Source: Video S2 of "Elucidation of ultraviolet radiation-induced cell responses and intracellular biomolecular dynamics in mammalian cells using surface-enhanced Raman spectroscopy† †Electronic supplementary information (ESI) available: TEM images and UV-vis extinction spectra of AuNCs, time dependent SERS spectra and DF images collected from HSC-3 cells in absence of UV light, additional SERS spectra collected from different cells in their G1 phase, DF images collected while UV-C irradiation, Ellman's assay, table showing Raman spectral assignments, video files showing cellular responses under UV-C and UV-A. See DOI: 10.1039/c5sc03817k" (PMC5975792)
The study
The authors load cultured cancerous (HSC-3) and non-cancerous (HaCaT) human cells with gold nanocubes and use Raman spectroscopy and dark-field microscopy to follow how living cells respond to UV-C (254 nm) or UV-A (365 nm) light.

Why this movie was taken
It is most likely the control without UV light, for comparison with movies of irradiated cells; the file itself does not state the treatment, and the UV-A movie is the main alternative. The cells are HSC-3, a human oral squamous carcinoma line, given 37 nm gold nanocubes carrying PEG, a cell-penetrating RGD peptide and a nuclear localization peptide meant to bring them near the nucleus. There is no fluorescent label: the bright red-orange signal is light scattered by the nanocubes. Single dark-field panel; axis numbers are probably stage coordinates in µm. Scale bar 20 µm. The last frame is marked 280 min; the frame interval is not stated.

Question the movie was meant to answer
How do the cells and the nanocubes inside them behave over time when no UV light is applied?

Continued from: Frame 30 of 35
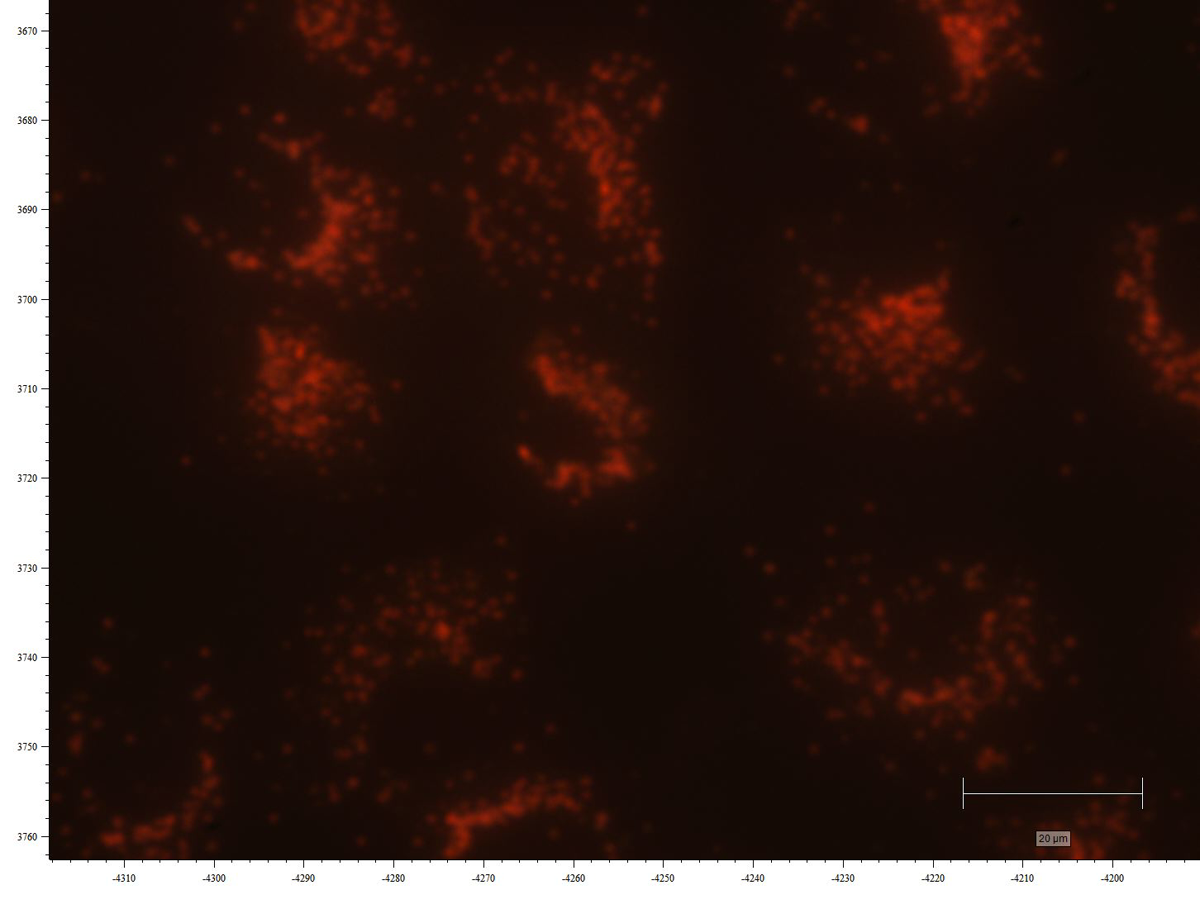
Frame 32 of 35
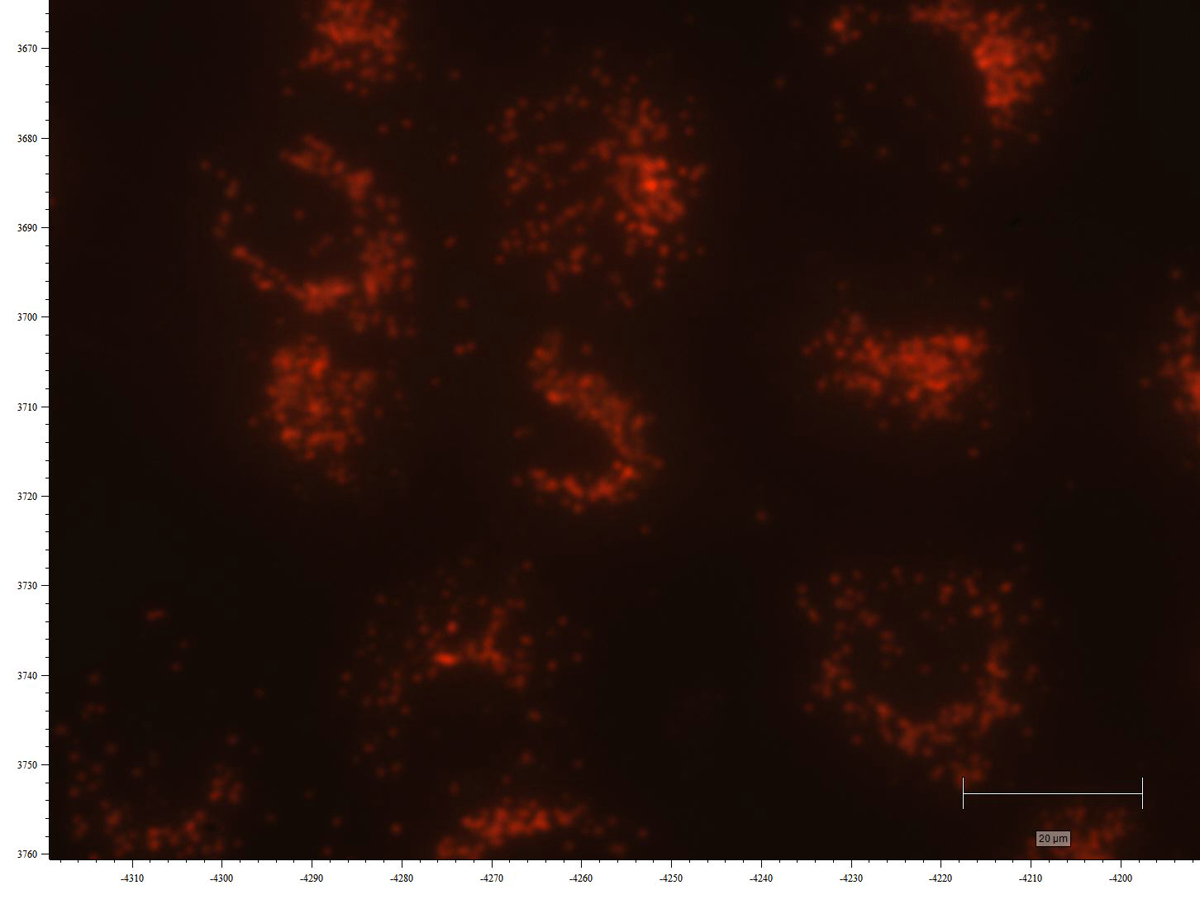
The cells keep moving cargo around nuclei that still appear to exclude it. The upper-left cell shows this best: its one-sided crescent first splits into an upper band and a lower-right cluster, then continues along the opposite edge to make a ring, still open at one side, around an oval with only a few puncta. That strengthens the reading of a nucleus there. Vesicles have probably spread around its margin, although the nucleus settling between them or a change in its depth could also open the ring.

The neighbour above the central cell instead gathers its long arc into a dense cluster on one flank, perhaps a renewed centrosomal pool. The right-hand clump reverses its loosening, flattening into a broad band, perhaps as the cell reshapes. The large cell briefly thickens one side, then spreads puncta around both flanks. In the cell below and left of the central one, scattered puncta condense into a short band beside a dark hollow, and its whole cargo field slides about 4 µm sideways beneath the central cell. Cluster and hollow move together, so this cell is probably migrating.

The central cell keeps its C. No division or fragmentation is visible, so rearrangement remains independent and active this late.

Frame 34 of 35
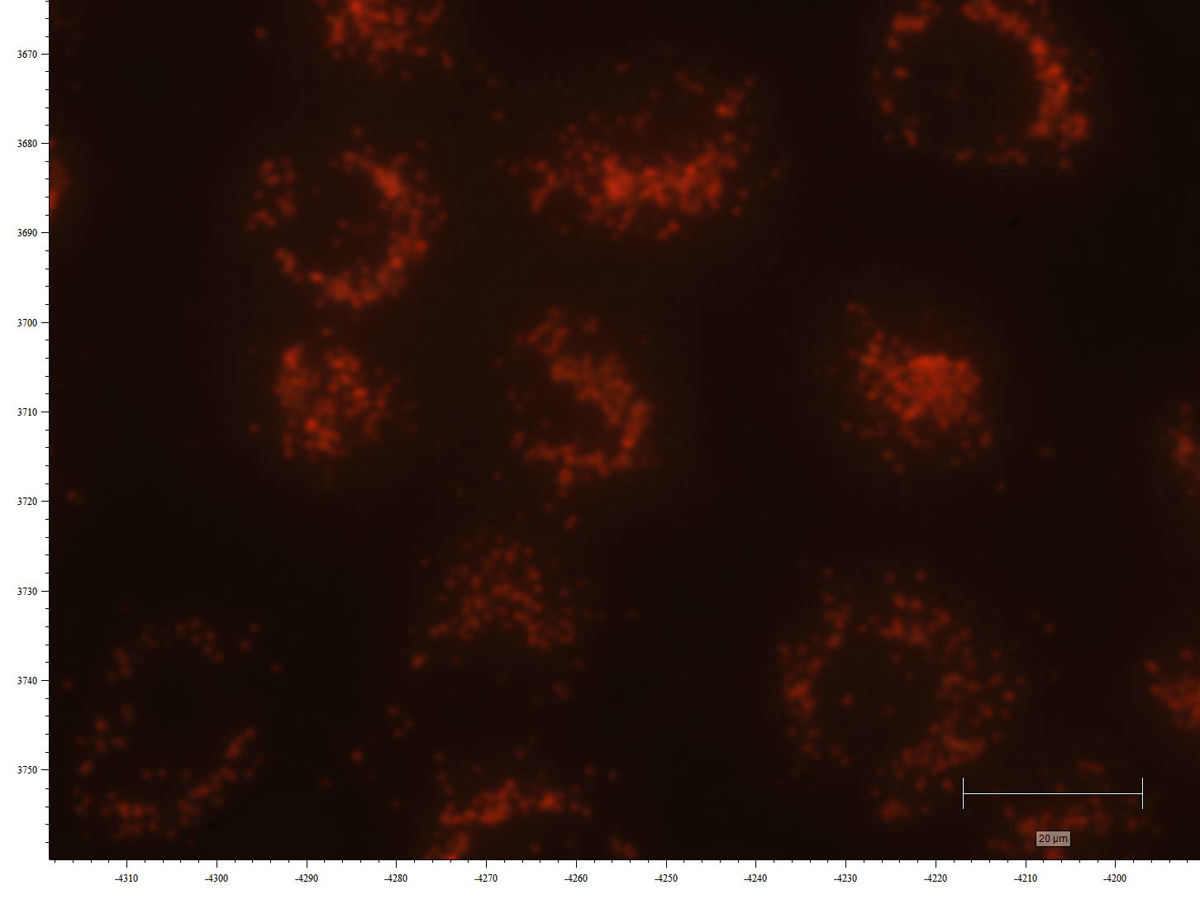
The cells again show cargo pools passing from one side of the nucleus to another within a couple of frames. The neighbour above the central cell loses its dense flank cluster in steps: puncta first line the opposite lower edge, then gather into a broad band along the base, open toward a sparser zone above. I called that cluster a renewed centrosomal pool, but so quick a shift makes a fixed anchor less likely. Vesicles probably ran along microtubules around the nucleus, or nuclear turning or cell reshaping carried them.

The top-right cell unfolds its wedge into an arc, then a nearly closed ring around a wide clear zone, again as expected if its nucleus excludes the vesicles. The right-hand cell instead contracts its band into a compact clump. Below the central cell, the short band breaks up into scattered puncta that then arch over the dark hollow.

That lower cell keeps travelling, its cargo centre closing on the central cell's from about 28 to 24 µm, and the right-hand clump shifts nearly 6 µm relative to the central cell, so whole cells are probably still migrating. The upper-left ring and central C persist. No division or fragmentation is visible, so cargo remains mobile and perinuclear near the movie's end.

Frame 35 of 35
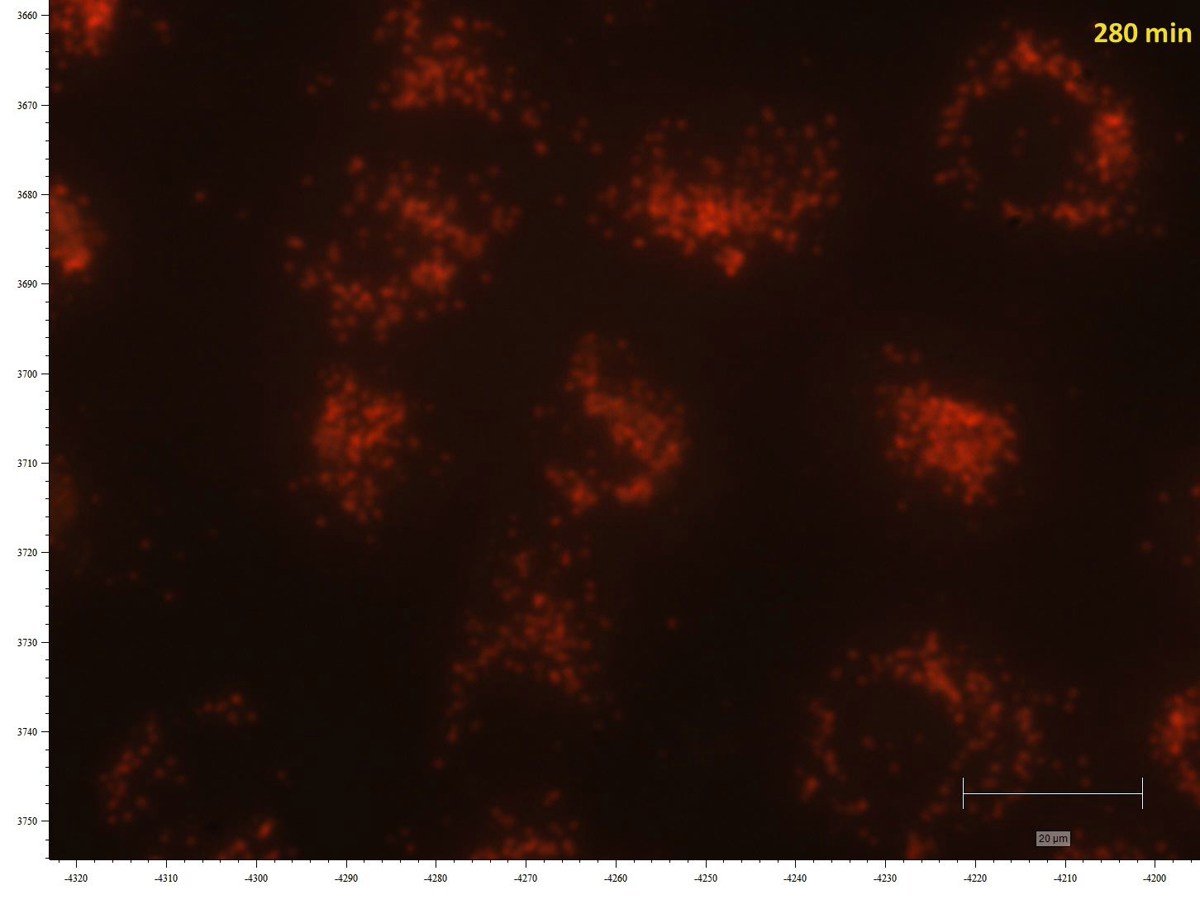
The cells are still shuffling their cargo at 280 min, and the newest arrangements prove as temporary as earlier ones. The upper-left cell breaks its ring within one frame: puncta scatter outward and into the former clear zone, with denser patches left on the right and base. Vesicles have probably moved over or under the nucleus, or the nucleus has turned or changed depth. The large cell loses its lower-right band while its upper margin grows denser. The right-hand clump tightens slightly, and the neighbour above the central cell keeps its basal band.

The top-right ring still surrounds a nearly empty zone, and the central C survives with a break in its lower limb, so cargo remains perinuclear, with no evidence of bulk nuclear entry.

No cell visibly divides or fragments. This fits tolerated loading if this is indeed the unirradiated control, but under five hours and about a dozen cells are too little to judge proliferation, and scattering alone cannot prove viability.

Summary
HSC-3 cells hold internalised nanocubes as discrete puncta, probably in endosomes or lysosomes, around a clear zone that is probably the nucleus. In other cells, dynein draws such vesicles toward the centrosome and kinesin carries them outward [PMC9452499]; that balance could produce the shifting crescents, clumps and rings seen here. Puncta filled the central cell's clear zone by about 70 min, but two bands flanked it again by 92 min, favouring passage above or below the nucleus, or nuclear turning. The cell above changed from a crescent near 92 min to two separate pools at 170 min and a basal band by 280 min. The upper-left cell formed a compact clump, a crescent and then an open ring after 170 min, losing the ring by 280 min. The central C was more durable. Neighbours changed independently, and rearrangement did not slow toward the end. Cells also moved: relative to the central cell, cargo of the right-hand cell travelled about 26 µm and that of the cell below it about 13 µm. No division, fragmentation or overt cargo loss was visible.

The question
The movie answers partly. If this is the unirradiated control, loaded cells tolerate imaging for 280 min without visible collapse, keep changing position, and continually rearrange cargo that stays mainly perinuclear. Frames 1, 16, 25, 32 and 35 show this. A companion movie of the paper, whose file does not state its treatment, looks different: its cells change early, then both cells and cargo become almost motionless from about 40 min to its end at 165 min. No such arrest occurs here, and the third movie stays mobile for its 80 min. Clear zones at frames 25 and 32, and the top-right ring at frame 35, argue against bulk nuclear entry, though single focal planes cannot exclude a few particles. The movie cannot identify its own treatment, show what UV changes, or establish viability or proliferation: cell edges are faint, few cells are in view, and observation ends before five hours. UV movies with stated treatment and a viability assay are needed.

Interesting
First, the right-hand clump and the large cell approach each other in bursts, not steadily: their cargo centres lie about 52 µm apart at frame 1, 49 at frame 11, 40 at frame 16, stay near 37 to 38 from frame 19 to frame 31, and reach about 30 at frame 35. The right-hand cell accounts for most of this, because the large and central cells end with nearly the same spacing. Its net rate is about 5 µm per hour. Later, between frames 28 and 34, the cell below closes on the central cell from 33 to 24 µm. This suggests migration, moderately surely, since cargo can shift inside cells and the central cell's own motion is unknown. Membrane labelling and tracking, with unloaded controls, would test it.

Second, the central cell keeps cargo mostly on one side while neighbours reshuffle. A stable centrosome or cell polarity could anchor it; confidence is low. Labelling centrosomes, nuclei and microtubules would separate vesicle transport from nuclear rotation, and dynein inhibition or nocodazole would test the motor and track.

Third, clear zones persist despite the nuclear localization peptide. Vesicle trapping could hide the peptide from importins, or the coated cubes could be too large for pores, which pass cargo only up to about 39 nm [PMC3814595]. Exclusion of most cargo is fairly sure, its cause is not. LAMP1 and nuclear co-labelling with electron microscopy would distinguish them.

